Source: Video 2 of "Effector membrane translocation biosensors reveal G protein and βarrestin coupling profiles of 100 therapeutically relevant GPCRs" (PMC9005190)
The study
The authors build BRET sensors that report which G proteins and βarrestins a receptor activates, test them in cultured human cells, and use them to profile 100 human receptors.

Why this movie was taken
It tests the Gi/o sensor by microscopy as well as by plate reader. Live HEK293 cells express the dopamine D2 receptor, Gαi2, the luciferase-tagged Gi/o-binding part of Rap1GAP (Rap1GAP-RlucII, energy donor) and rGFP-CAAX (energy acceptor, anchored at the plasma membrane). Cells were imaged before and after 1 µM dopamine; when it was added is not marked. Colour is the BRET ratio (acceptor photons over total photons, scale 0.0 to 0.5), from black and purple or blue (low) to red and white (high); a higher ratio means donor and acceptor are closer. Brightness is total luminescence. Single panel, 60x objective, field 137 µm x 137 µm, 100 s between images; the file repeats images (about 17 distinct). No printed clock or scale bar.

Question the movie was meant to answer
Does the BRET signal change in cells given dopamine, and if so when and where in the cell?

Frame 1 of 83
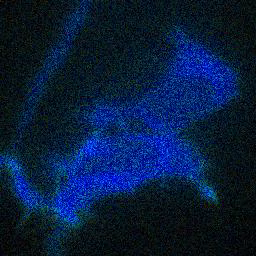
These HEK293 cells carry a Gi signalling pathway rebuilt so that it reports on itself. At rest, Gαi2 holds GDP and sits with Gβγ on the inner face of the plasma membrane. Dopamine-bound D2 receptor makes Gαi2 swap GDP for GTP, and the GTP-bound form exposes a surface that Rap1GAP's Gi/o-binding region recognises. Rap1GAP-RlucII should then move from the cytosol to active Gαi2, bringing the luciferase close to rGFP-CAAX in the membrane and raising BRET. Hydrolysis of GTP would release it, so the ratio reads the balance of Gαi2 activation and shut-off. The experiment asks whether dopamine shifts that balance, and where.

For now the pathway looks mostly quiet: the ratio is low throughout the cell cluster, with no continuous high-ratio rim at the cell borders, as expected if most donor is not at the membrane. This fits cells not yet given dopamine. Luminescence fills the cell bodies, with dimmer central areas that are possibly nuclei holding less donor. The ratio is slightly higher in some thin processes and edges, probably because membrane makes up more of the volume there, so chance donor–acceptor proximity or basal Gαi2 activity counts for more; sparse photons make these small differences uncertain.

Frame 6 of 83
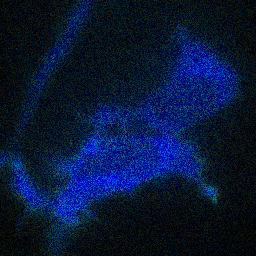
The Gi pathway stays at its resting level: about one imaging step (100 s) later, the ratio is still low across the cluster and no high-ratio rim has formed at any cell border. Most Rap1GAP-RlucII is therefore probably still away from the membrane, with little Gαi2-GTP there to hold it. In other cell assays Gi activation by dopamine usually shows within seconds to a minute, so these cells have probably not met the drug yet.

The cells themselves are remodelling. The thin edge facing the gap between the main cluster and the neighbouring process has changed shape, the tip of the slender process at the lower cell's end nearest the upper cell has shifted, and the dim sheet joining the two cells has thinned. The slightly raised ratio persists at that tip but has weakened along other edges, in step with a fading haze of scattered light around the cells that itself reads a higher ratio. Haze mixing into dim edges therefore probably explains much of the edge signal, so it need not mean basal Gαi2 activity.

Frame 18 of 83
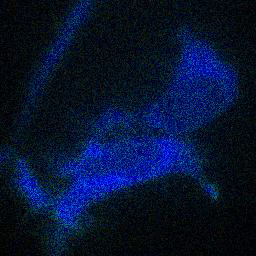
The Gi pathway is holding a steady resting balance: over roughly another 200 s the ratio stays low through every cell body and no high-ratio rim appears at any border. Gαi2 turns over GTP within seconds to minutes in other work, so a flat ratio this long suggests that activation and shut-off are level, with little Gαi2-GTP available to draw Rap1GAP-RlucII to the membrane. This still fits cells that have not met dopamine. The slight rise at the slender process's tip is a little weaker, but the surrounding haze has faded too, so the change says little about Gαi2.

Meanwhile the cells are pulling in. The small protrusions along the lower cell's free edge have drawn back, leaving a smoother outline, and the upper cell has narrowed where it meets the lower one, so the dim gap between them is clearer. Both cells have lost area steadily since the start, by roughly a tenth. This is probably actin-driven retraction, perhaps of cells loosening their hold on the dish, and it runs without any ratio change, so it does not need strong Gi activation.

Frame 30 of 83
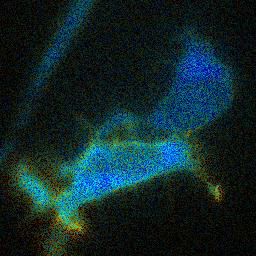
The Gi pathway has switched on. The ratio was still low 100 s earlier, then rose in every cell within one imaging step, so dopamine most likely reached them in that gap. D2 receptors are probably loading Gαi2 with GTP faster than it is hydrolysed, and Gαi2-GTP is drawing Rap1GAP-RlucII from the cytosol to the membrane, beside rGFP-CAAX.

The location supports this: the ratio is highest in the slender process at one end of the lower cell, in the outward process and short projection at its narrow end, and along a thin rim where the lower and upper cells face each other. These places are rich in membrane. The lower cell's body rises less, probably because unbound cytosolic donor dilutes the signal, while membrane above and below the focal plane adds some. The upper cell rises by less than half as much as the lower one, perhaps because it carries less receptor, Gαi2 or acceptor relative to donor. The faint haze outside the cells rises as well, so scattered light may supply part of the weakest responses. The 100 s interval hides how quickly recruitment began.

Both cells continue to retract.

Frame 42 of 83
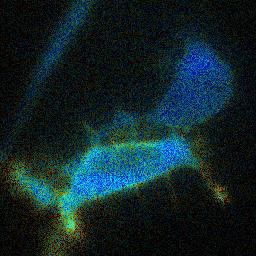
The Gi pathway is holding its switched-on state. About 200 s after the jump was first seen, the lower cell's ratio is almost exactly where the first raised image put it, so recruitment had reached a plateau by then. D2 receptors are probably still reloading Gαi2 with GTP about as fast as it is hydrolysed. Individual Gαi2 molecules should have cycled repeatedly by now, which makes a persistent signal more likely to reflect continuing activation than one long-lived burst.

Rap1GAP-RlucII recruitment now maps more clearly to the plasma membrane. The lower cell's border facing the upper cell carries a more continuous high-ratio rim, and a thinner one lines its opposite free edge, while its interior stays lower, as expected if unbound donor remains in the cytosol. The upper cell still responds weakly.

The slender process's tip has moved outward by about 3 µm, the lower cell's narrow end has drawn into a slimmer projection, and the upper cell has pulled back further. Gi-released Gβγ can drive remodelling in other cells, but these edges were already moving before the response.

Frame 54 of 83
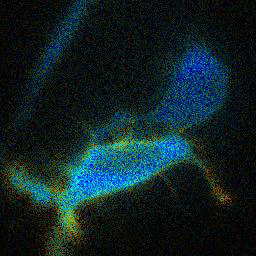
Dopamine signalling through Gαi2 is still going about 400 s after the jump was first seen: the ratio stays raised and the high-ratio rim persists on the lower cell's border facing the upper cell. In other systems, GRKs and βarrestins can uncouple receptors within minutes, but no decline is visible here. The D2 receptor itself may resist desensitisation: in HEK-293 work it recruits arrestin yet is described as not desensitising, unlike the D3 receptor (PMC9854190). Abundant receptor could also keep reloading Gαi2, and bound Rap1GAP fragment may slow GTP hydrolysis by blocking RGS proteins.

The ratio has climbed further at the tip of the slender process on the lower cell's end nearest the upper cell, while the short projection at its opposite end holds the high ratio it already had. Rap1GAP-RlucII recruitment is probably most visible in such places because little cytosol holds unbound donor. The tip is also dimming, so continued thinning or sparse photons could add to its rise, which need not mean stronger local Gαi2 activation.

The upper cell and the separate straight process keep smaller rises, which fits cell-to-cell differences in expression. The upper cell goes on shrinking as it retracts.

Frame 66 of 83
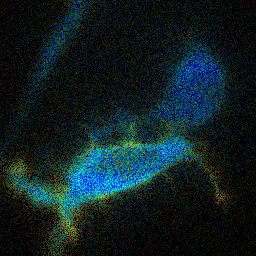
The Gi response is still on about 600 s after the jump was first seen. The lower cell keeps its raised ratio and membrane rim, so D2 receptors are probably still reloading Gαi2 with GTP and retaining Rap1GAP-RlucII there. Any desensitisation remains too small to see, although receptor or Gαi2 in excess could mask a partial loss.

The signal is being redistributed as the cells change shape. Thin strands spanning the gap toward the upper cell have become more distinct, with a raised ratio where one meets the rim. They are possibly retraction fibres or contacts left as the upper cell withdraws. The outward process at the lower cell's narrow end finishes in a broader, upturned tip with a higher ratio than its shaft. The base of the lower cell's short projection now has a lower ratio inside, while its far part keeps a high one. Unbound donor from the cell body could dilute the signal at the base, but the base has dimmed and not visibly widened, so there is no sign that extra cytosol has filled it, and a local change in recruitment or a focus shift is possible.

The upper cell has become smaller and rounder but still responds weakly, so reshaping alone does not produce a strong signal.

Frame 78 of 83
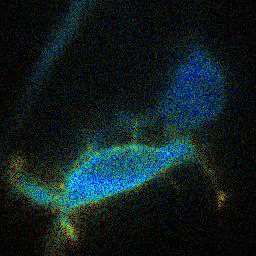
Gαi2 activation is still being sustained about 800 s after the jump was first seen: the lower cell keeps its raised ratio and high-ratio rim on both long sides, and its interior ratio has stayed within a few per cent of its first raised values. D2 receptors are probably still replacing Gαi2-GTP as it is hydrolysed, keeping Rap1GAP-RlucII at the membrane. Total luminescence has kept falling, most clearly in the upper cell, without pulling the ratio down, so fading light is not being read as shut-off.

The lower cell's short projection has slimmed at its base, where the ratio remains lower than in its brighter far part. Thinning has therefore not restored the base's ratio, so membrane-to-cytosol balance is not a complete account of it. An oval zone inside the cell body is dimmer but slightly higher in ratio than the brightest cytoplasm beside it. It is possibly the nucleus, where less unbound donor lets membrane above and below contribute more.

The slender process's tip has condensed into a brighter spot, while the outward process's tip has become dimmer and more diffuse, so its ratio is less certain. The upper cell still responds weakly and has lost well over a third of its starting area.

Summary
These HEK293 cells report Gi activation by moving a luciferase. Dopamine-bound D2 receptor loads Gαi2 with GTP, active Gαi2 recruits Rap1GAP-RlucII, and the donor comes close to rGFP-CAAX at the plasma membrane, raising BRET. GTP hydrolysis lets the donor leave. In other HEK cells a similar Rap1GAP fragment moves to rGFP-CAAX membranes with GTP-locked Gαo (PMC12329598).

For about 400 s (five images, frames 1 to 29), the pathway rested: ratios stayed low and cells had no high-ratio rim while they pulled in their edges. In the next image, about 500 s into the movie (frame 30), the ratio had risen across the group, nearly to its plateau. The lower cell then held that ratio within a few per cent, with a high-ratio rim, to about 800 s after the jump was first seen (frame 78). Its thin processes reached the highest ratios and its interior stayed lower, as expected if unbound donor remains in the cytosol. The upper cell rose less than half as much; the straight process also rose less than the lower cell. Sustained signal suggests that GTP loading kept pace with hydrolysis, though turnover was not measured. Both cells retracted throughout, starting before the response; the upper one lost well over a third of its area.

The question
Yes. BRET rises in one abrupt step between two consecutive images (the last shown in frames 24 to 29, the next from frame 30), and stays up in frames 42, 54 and 78. The increase is greatest at the lower cell's borders, its outward process and its slender projections, and weaker in its body and in the upper cell. This fits Rap1GAP-RlucII recruitment to active Gαi2 at the plasma membrane. The answer is clear for whether and where the signal changed, but partial for timing and cause. The addition time is unmarked, 100 s sampling hides the onset, and no vehicle, antagonist or Gαi2-free control is shown, so attributing the change to dopamine is likely but inferred. The faint haze outside the cells rises in the same step, so the weakest responses may include scattered light.

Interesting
1. Neighbouring cells respond unequally: the lower cell responds strongly, the upper cell weakly. Different amounts of receptor, Gαi2 or acceptor relative to donor could explain this. The difference is clear, its cause uncertain. The same study's TPαR–Gα13 movie also shows strong and weak responders side by side. Measuring rGFP and tagged receptor in each cell, then repeating with a stable line, would test it.

2. The response shows no obvious desensitisation for about 800 s. Spare receptors could sustain it, the Rap1GAP fragment could protect Gαi2-GTP from RGS proteins, or the D2 receptor may simply desensitise little, as described in HEK-293 work (PMC9854190). I am fairly sure it persists, but small losses could be missed. Adding a D2 antagonist mid-response would test for continuing activation; lowering receptor or sensor expression and comparing the D3 receptor would help separate the explanations.

3. Thin processes reach the highest ratios. Membrane-to-cytosol balance is the likelier cause, though the base of the lower cell's short projection fell in ratio without visibly filling and stayed low as it thinned, so that explanation is incomplete. Local signalling or focus is possible and photons are sparse there. A membrane-anchored donor control and faster, optically sectioned imaging of Gαi2 activity would distinguish them.

